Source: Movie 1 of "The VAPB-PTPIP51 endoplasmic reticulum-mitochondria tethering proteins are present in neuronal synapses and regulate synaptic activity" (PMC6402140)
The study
The authors use cultured rat hippocampal neurons, prepared from embryonic day 18 embryos and analysed at 20-23 days in vitro, to ask whether contacts between ER and mitochondria, and the tethering proteins VAPB and PTPIP51, have a role at synapses.

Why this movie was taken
It follows a contact reporter in living neurons before and after electrical field stimulation, used to induce synaptic activity. Neurons were transfected with SPLICSs, a split GFP with one part targeted to the outer mitochondrial membrane and the other to the ER; it fluoresces (green) only where the two organelles are about 10 nm apart. No siRNA treatment is mentioned for this movie. Single panel, time-lapse fluorescence microscopy, 60x objective, 37 °C, constant perfusion. The label CB marks a cell body. The printed clock (minutes:seconds) runs from 00:00 to 05:57 over 120 frames, about 3 s apart. Stimulation is applied at 30 s (methods: 30 Hz for 10 s). No scale bar.

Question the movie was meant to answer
Does the SPLICSs signal in the neurons change after electrical field stimulation, and if so how, when and where?

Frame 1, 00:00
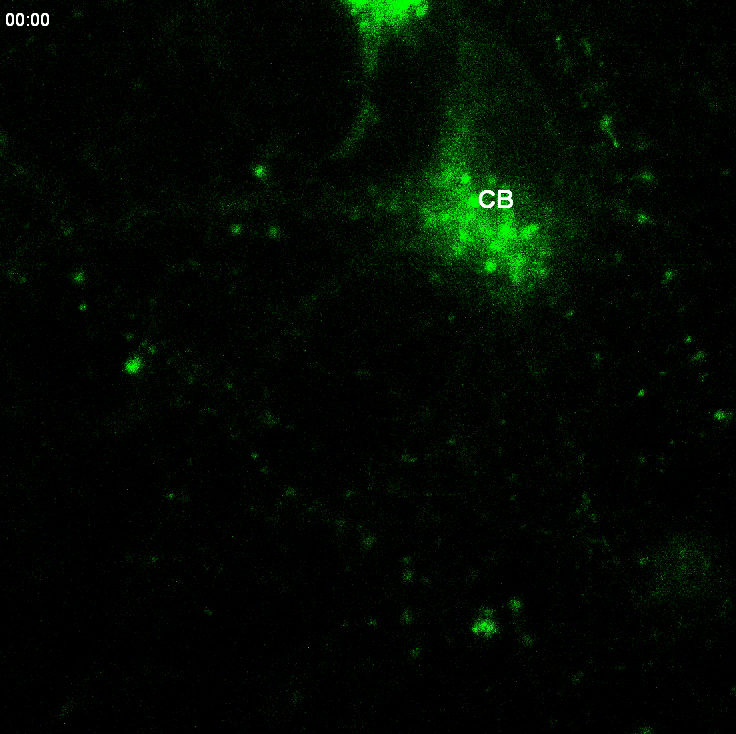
These hippocampal neurons hold part of their ER against their mitochondria, and SPLICSs fluoresces only where the two membranes lie about 10 nm apart, so each spot reports one or more contacts too small to resolve singly. Work in other systems shows that VAPB on the ER binds PTPIP51 on the outer mitochondrial membrane to help hold such contacts, where calcium released by the ER can enter mitochondria and promote ATP production, and lipids are exchanged. Field stimulation will fire the neurons and should drive calcium entry and transmitter release; the test is whether contacts then increase, and whether in the cell body, the neurites or both.

The neurons are now at rest, 30 s before stimulation, and already maintain contacts. The labelled cell body holds a dense cluster of SPLICSs spots, as expected where ER and mitochondria are abundant, within a haze that is probably out-of-focus signal. A second strongly fluorescent structure at the field edge, probably another soma, sends out a process. Elsewhere, sparse, mostly dim puncta probably mark contacts in axons and dendrites, though without a synaptic or neurite marker they cannot be assigned to synapses. Reporter brightness also depends on expression and focus, so each region must be compared with its own baseline.

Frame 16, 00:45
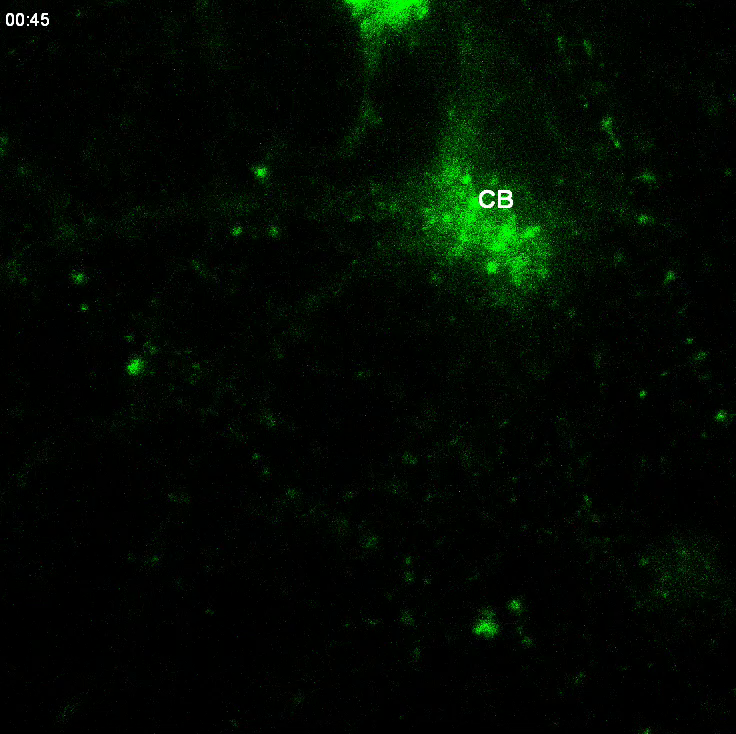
The neurons have now received the whole 10 s stimulus train, which ended about 5 s ago, and the first small gain in ER-mitochondria contact signal is appearing in their outer processes. SPLICSs was essentially flat before the train. By now it is up about a quarter in the outer stretch of the labelled neuron's thicker leftward neurite, about an eighth in the outer part of its upward process, and the farthest stretch of the thinner oblique neurite emerges from near background. The stretches nearest the soma have changed by 10% or less, and the somatic cluster has not brightened.

The start during or just after firing suits a response to calcium entry, which takes milliseconds to seconds, but a slight focus shift could also reveal thin processes first. Split GFP needs time to reconstitute after its halves meet (PMC5988678), so the contacts themselves may have formed somewhat earlier or in larger number than SPLICSs yet shows. Bright puncta in the presumed neurites persist in nearly the same places, so most existing contacts are stable over tens of seconds.

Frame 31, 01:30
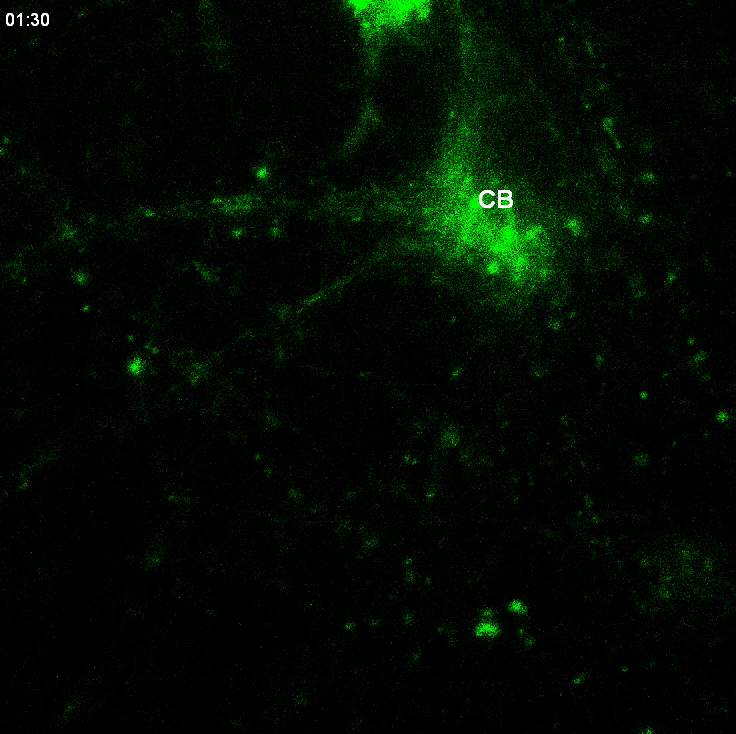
The neuron's SPLICSs signal is now rising strongly in its processes, about 20 to 50 s after the stimulus ended, consistent with more ER-mitochondria contacts there. The thicker leftward neurite gains first in its outer stretches and then nearer the cell body, with its middle stretch about 2.5 times its resting level. The oblique one becomes clear mainly after 01:15. Both now carry streaks, perhaps contacts along elongated mitochondria. The soma lags, up only about 4%.

Contacts also build at one discrete site: just beside the soma a faint patch strengthens in place from about 01:24 into a bright round punctum. This gradual growth, without spots seen streaming from the soma, suggests local tethering of organelles already there better than delivery, although a mitochondrion moving into focus could look similar.

Established bright puncta mostly hold or dim slightly and keep their size, so a general gain in detection is unlikely. Focus drift remains possible, because some somatic spots blur as the processes sharpen, and a tilted focal change could itself sweep from outer to inner stretches. Reporter reassembly would delay the apparent onset.

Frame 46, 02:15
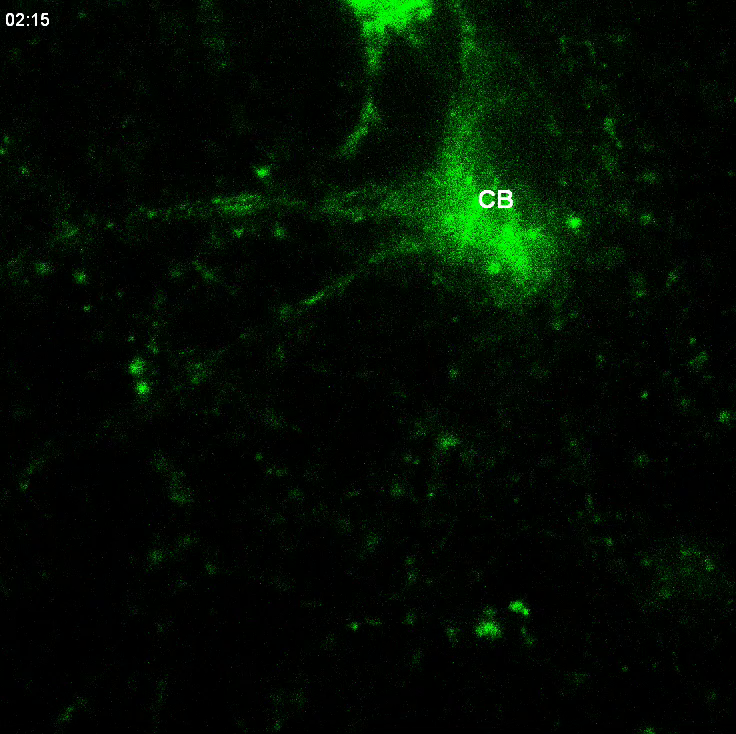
The neurons keep gaining SPLICSs signal up to 95 s after the train ended, so the response is slow and sustained, and it now includes the soma. Both leftward neurites of the labelled cell strengthen in place, and near the soma the thicker one resolves into parallel streaks, as if contacts line mitochondria along its length. The soma is now about a fifth above rest and the base of its upward process about two thirds above; little of the soma is saturated, so this modest gain is readable, although its original spots are blurring. From about 02:00 the second presumed soma and its process also brighten, as expected if field stimulation acts on both cells, though a shared focus shift could do the same.

Cytosolic calcium usually falls within seconds after such a train, so continued growth suggests slower downstream tethering, delayed GFP reassembly, or both. Split GFP may also come apart poorly (PMC5988678), letting signal accumulate. The new punctum beside the soma has become one of the brightest isolated spots. A second spot appears beside a bright punctum to the left from about 02:00 to 02:15, either a new contact or a moved organelle, since its neighbour dims meanwhile. Many other puncta hold or slowly dim.

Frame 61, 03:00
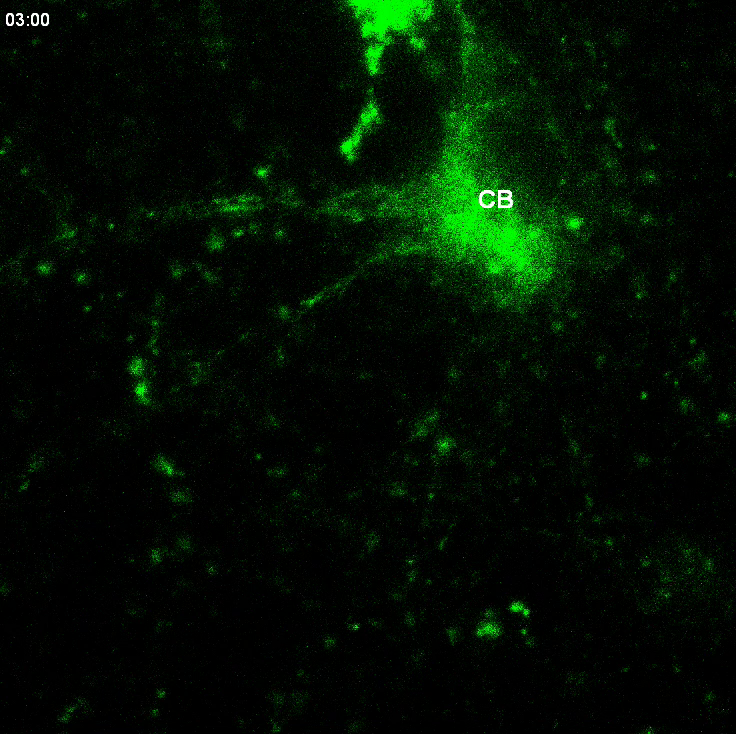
The neurons' response is now uneven: SPLICSs signal climbs steeply in the second presumed soma and its process, about 95 to 140 s after the train, while the outer and middle stretches of the labelled cell's two leftward neurites nearly level off. The stretches nearest the labelled soma still gain, and the soma itself reaches about a third above rest. The second cell's process brightens most clearly by about 02:45 and condenses into intense segments with a dim gap between them. Contacts are probably concentrating where mitochondria sit beside ER, with few in the gap, although a process coming into sharper focus would look similar.

Farther out, some presumed neurites gain contacts locally: an elongated spot strengthens to the lower left from about 02:30, and below the soma faint streaks emerge, one beside a brightening punctum and one farther down. The spot that appeared beside the left bright punctum keeps gaining. Most established puncta instead hold or slowly dim, so this is not a uniform gain. Tethering could depend on local calcium history or organelle supply, but small organelle movements into focus could also contribute. The soma's spots are harder to separate, so some of its gain may be out-of-focus signal.

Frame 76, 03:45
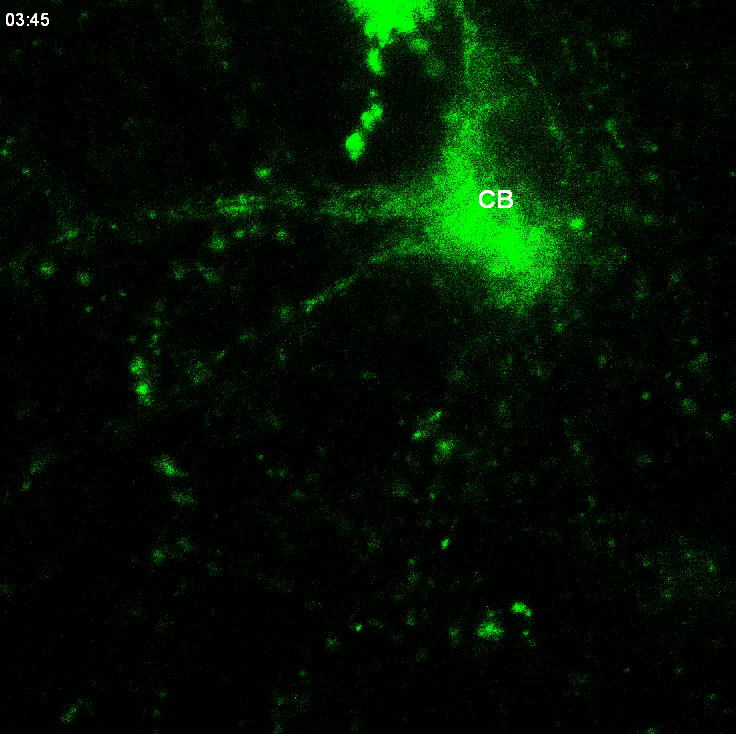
The contact-bearing organelles now change shape at several separate sites, 140 to 185 s after the train. In the second presumed soma's process, the elongated segments narrow from about 03:15 and separate into rounded beads by about 03:40. Far from that process, below the labelled soma, a short streak shortens into a compact round spot while brightening, and another diffuse streak condenses into two spots. Mitochondria at these sites may be rounding or dividing: in other cells calcium can promote fission and ER contacts mark division sites, and in stimulated hippocampal neurons somatic mitochondria swell in a calcium-dependent way (PMC6062868). Change at distant sites within the same half-minute hints at a shared trigger, such as calcium load or light stress. Beading of the process itself could look similar, and without a mitochondrial marker these cannot be separated.

The labelled soma and the base of its upward process continue their steady climb, to about 1.6 and 2.8 times rest, while the outer stretches of its leftward neurites stay on a plateau and the nearest stretches still gain slowly. Spots in the soma merge, so out-of-focus signal could contribute. The second cell's process reaches its maximum, and most established puncta hold or dim, so contact gain remains local.

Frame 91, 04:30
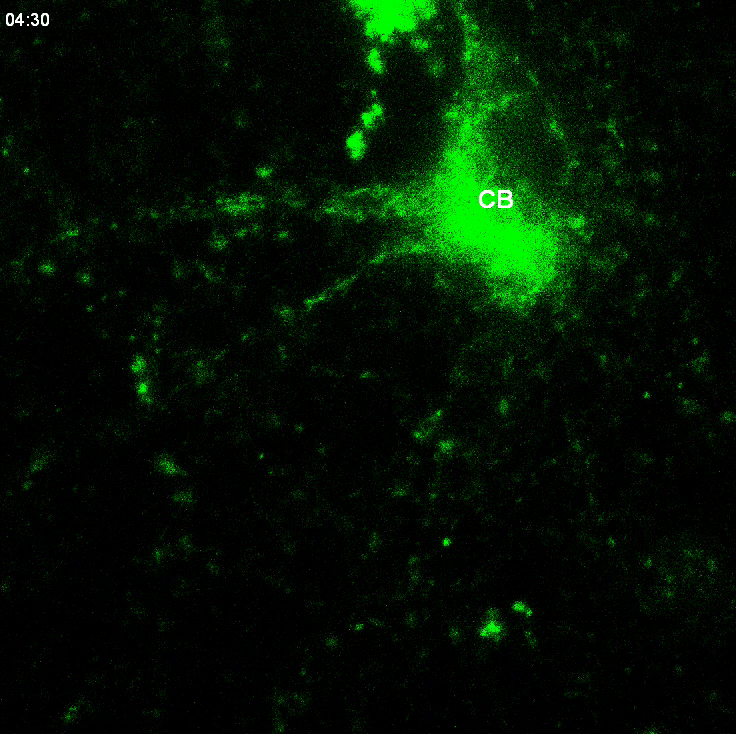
The labelled neuron keeps accumulating SPLICSs signal in its soma and the nearest parts of its processes, 185 to 230 s after the train, so the late response is centred on the cell body. The soma is now about 1.7 times its resting level despite spreading saturation, while the upward process and the first stretches of both leftward neurites become stronger and better defined. ER and mitochondria are abundant here, so slow tethering or continued GFP reassembly could both sustain the rise.

The second presumed soma's process keeps its beads with almost no further change in shape or spacing, and its signal has stopped rising. Whatever rounded them has stopped, with no sign of progressive fragmentation or of recovery.

Farther out, contacts do not share this gain. The compact spots that condensed from streaks below the soma persist, so those were lasting rearrangements rather than passing movement. Most other puncta dim slowly, including the one beside the soma, yet keep their size, which points to photobleaching more than defocus. A slow focus drift could still exaggerate the somatic rise.

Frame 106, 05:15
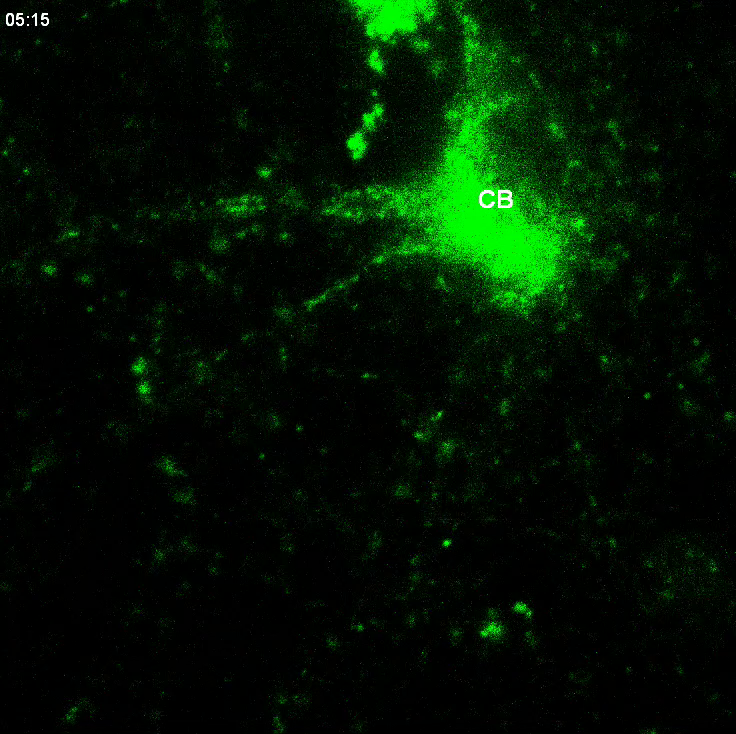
The labelled neuron's SPLICSs response is now reaching a plateau, 230 to 275 s after the train. Its soma and the base of its upward process gain only slightly more and stop rising at about 05:05. The first stretches of its leftward neurites also finish their rise, and all these parts stay well above their resting level. The second presumed soma's process keeps the same beads but has slipped about a tenth below its peak. Contact formation may now balance loss in the labelled cell, or most available ER-mitochondria pairs may already be tethered. Reassembled split GFP that separates poorly (PMC5988678) would also hold the signal up, so persistence does not prove lasting tethering, and saturation could hide a further somatic gain.

Farther out, most puncta keep dimming slowly, as does the lower-left spot that appeared after stimulation, while the compact spot farthest below the soma stays bright. Their sizes barely change, so photobleaching is more likely than strong defocus, although true contact loss cannot be excluded. The field's puncta have slid together by nearly one punctum's width since the start, which is movement of the sample rather than organelle transport.

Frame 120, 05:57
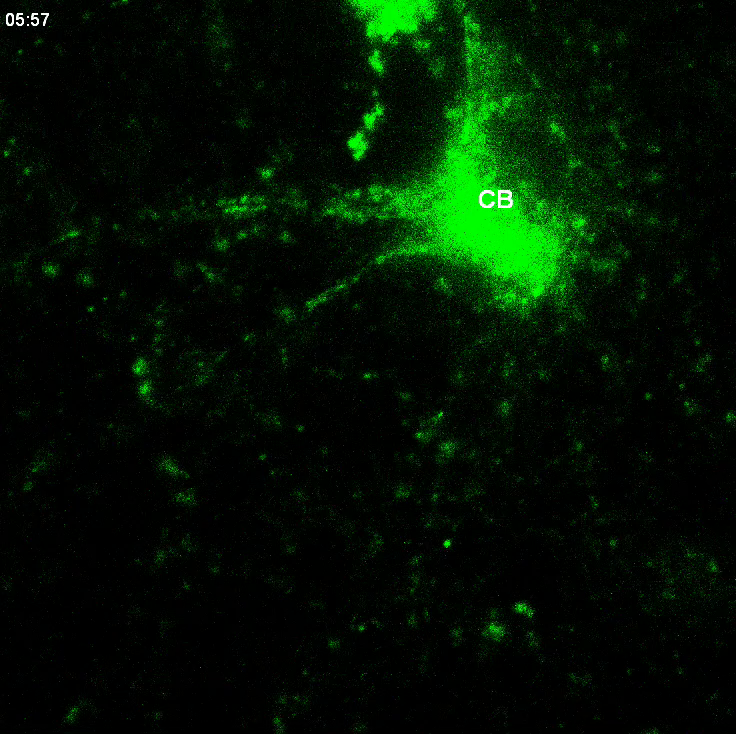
The labelled neuron holds its raised SPLICSs signal to the end, 275 to 317 s after the train, with no clear further gain. Its soma stays about 1.8 times rest, and its upward process and both proximal leftward neurites barely change. The outermost stretch of the thicker neurite, the second cell's beaded process and most distant puncta dim slightly, probably through bleaching, although some contact loss is possible.

Across the movie, the reporter is flat before stimulation, begins to rise in outer processes during or just after the train, then in proximal neurites and the soma, and appears at a few new puncta while established ones dim. This supports an activity-linked increase in ER-mitochondria contacts, probably through tethering of organelles already there; such contacts could help match calcium uptake and ATP supply to synaptic demand. Possible focus drift, saturation and lack of an unstimulated comparison weaken the causal link. Poorly reversible GFP reassembly leaves contact persistence uncertain, and nothing here identifies synapses or tests VAPB-PTPIP51.

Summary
Neurons hold part of their ER within about 10 nm of mitochondria, where the organelles can exchange calcium and lipids. SPLICSs fluoresces at these contacts, so brightness reports their number or extent, filtered by slow GFP reassembly. At rest, contacts are dense in the labelled soma and sparse elsewhere, and the signal in processes is essentially flat. By 00:45 the outer processes are just beginning to rise, with no somatic gain. Over the next minute the labelled neuron's leftward neurites gain signal in place, first in outer stretches and then nearer the cell body; the outer parts level off before 03:00. The soma climbs from about 01:15 to a plateau near 05:05, at about 1.8 times rest, and its upward process more than triples. The second presumed soma and its process rise from about 02:00, peak near 03:40 and then slip slightly, while the process rounds into beads. A few bright puncta appear in place, whereas established ones slowly dim. Activity-driven calcium signalling probably promotes tethering of organelles already present, which could help match mitochondrial calcium uptake and ATP supply to demand, but the movie shows neither calcium nor tethers.

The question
Yes, SPLICSs signal rises after stimulation. The flat baseline and the start of the rise in outer processes during or just after the train fit a response to stimulation, but the movie does not prove the cause. The gain is small at 00:45, strong in the labelled neuron's neurites at 01:30, about a fifth in its soma at 02:15, strong in the second cell at 03:00, and largely maintained at 05:57. It is broad in the soma and processes, and patchy farther out. A second movie of the study, of neuron processes, likewise shows a flat baseline and a gradual rise from about 01:00. Neither has an unstimulated comparison. Somatic spots blurred as neurites sharpened, so focus drift could contribute, although established puncta kept nearly the same size and dimmed, which argues against a general gain in detection. Saturation hides the full late somatic gain, and synaptic contacts cannot be identified here.

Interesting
1. Contact-bearing structures round up at separate sites within about 40 s: the second cell's process beads between 03:15 and 03:40, and streaks below the labelled soma condense into compact spots by about 03:50. Mitochondria may be rounding, dividing or swelling after calcium load or light stress. I am confident of the shape change, not its cause. Mitochondrial and cytosolic markers, Drp1 inhibition and unstimulated imaging would separate these.

2. The rise runs from outer neurites toward the soma. Contacts may form sooner where calcium entry is larger or processes are thin. My confidence in the order is moderate and in its cause low, because a focal change could sweep the same way and blur could mask early somatic gain. Z-stacks at lower exposure with a calcium indicator and a constant fluorescent reference would test it.

3. The labelled neuron's signal stays high for minutes, whereas cytosolic calcium usually falls within seconds. Contacts may be lasting, or reassembled GFP may not separate (PMC5988678). I am confident of persistence only. A reversible contact reporter, or electron microscopy of neurons fixed at successive times, would distinguish these.

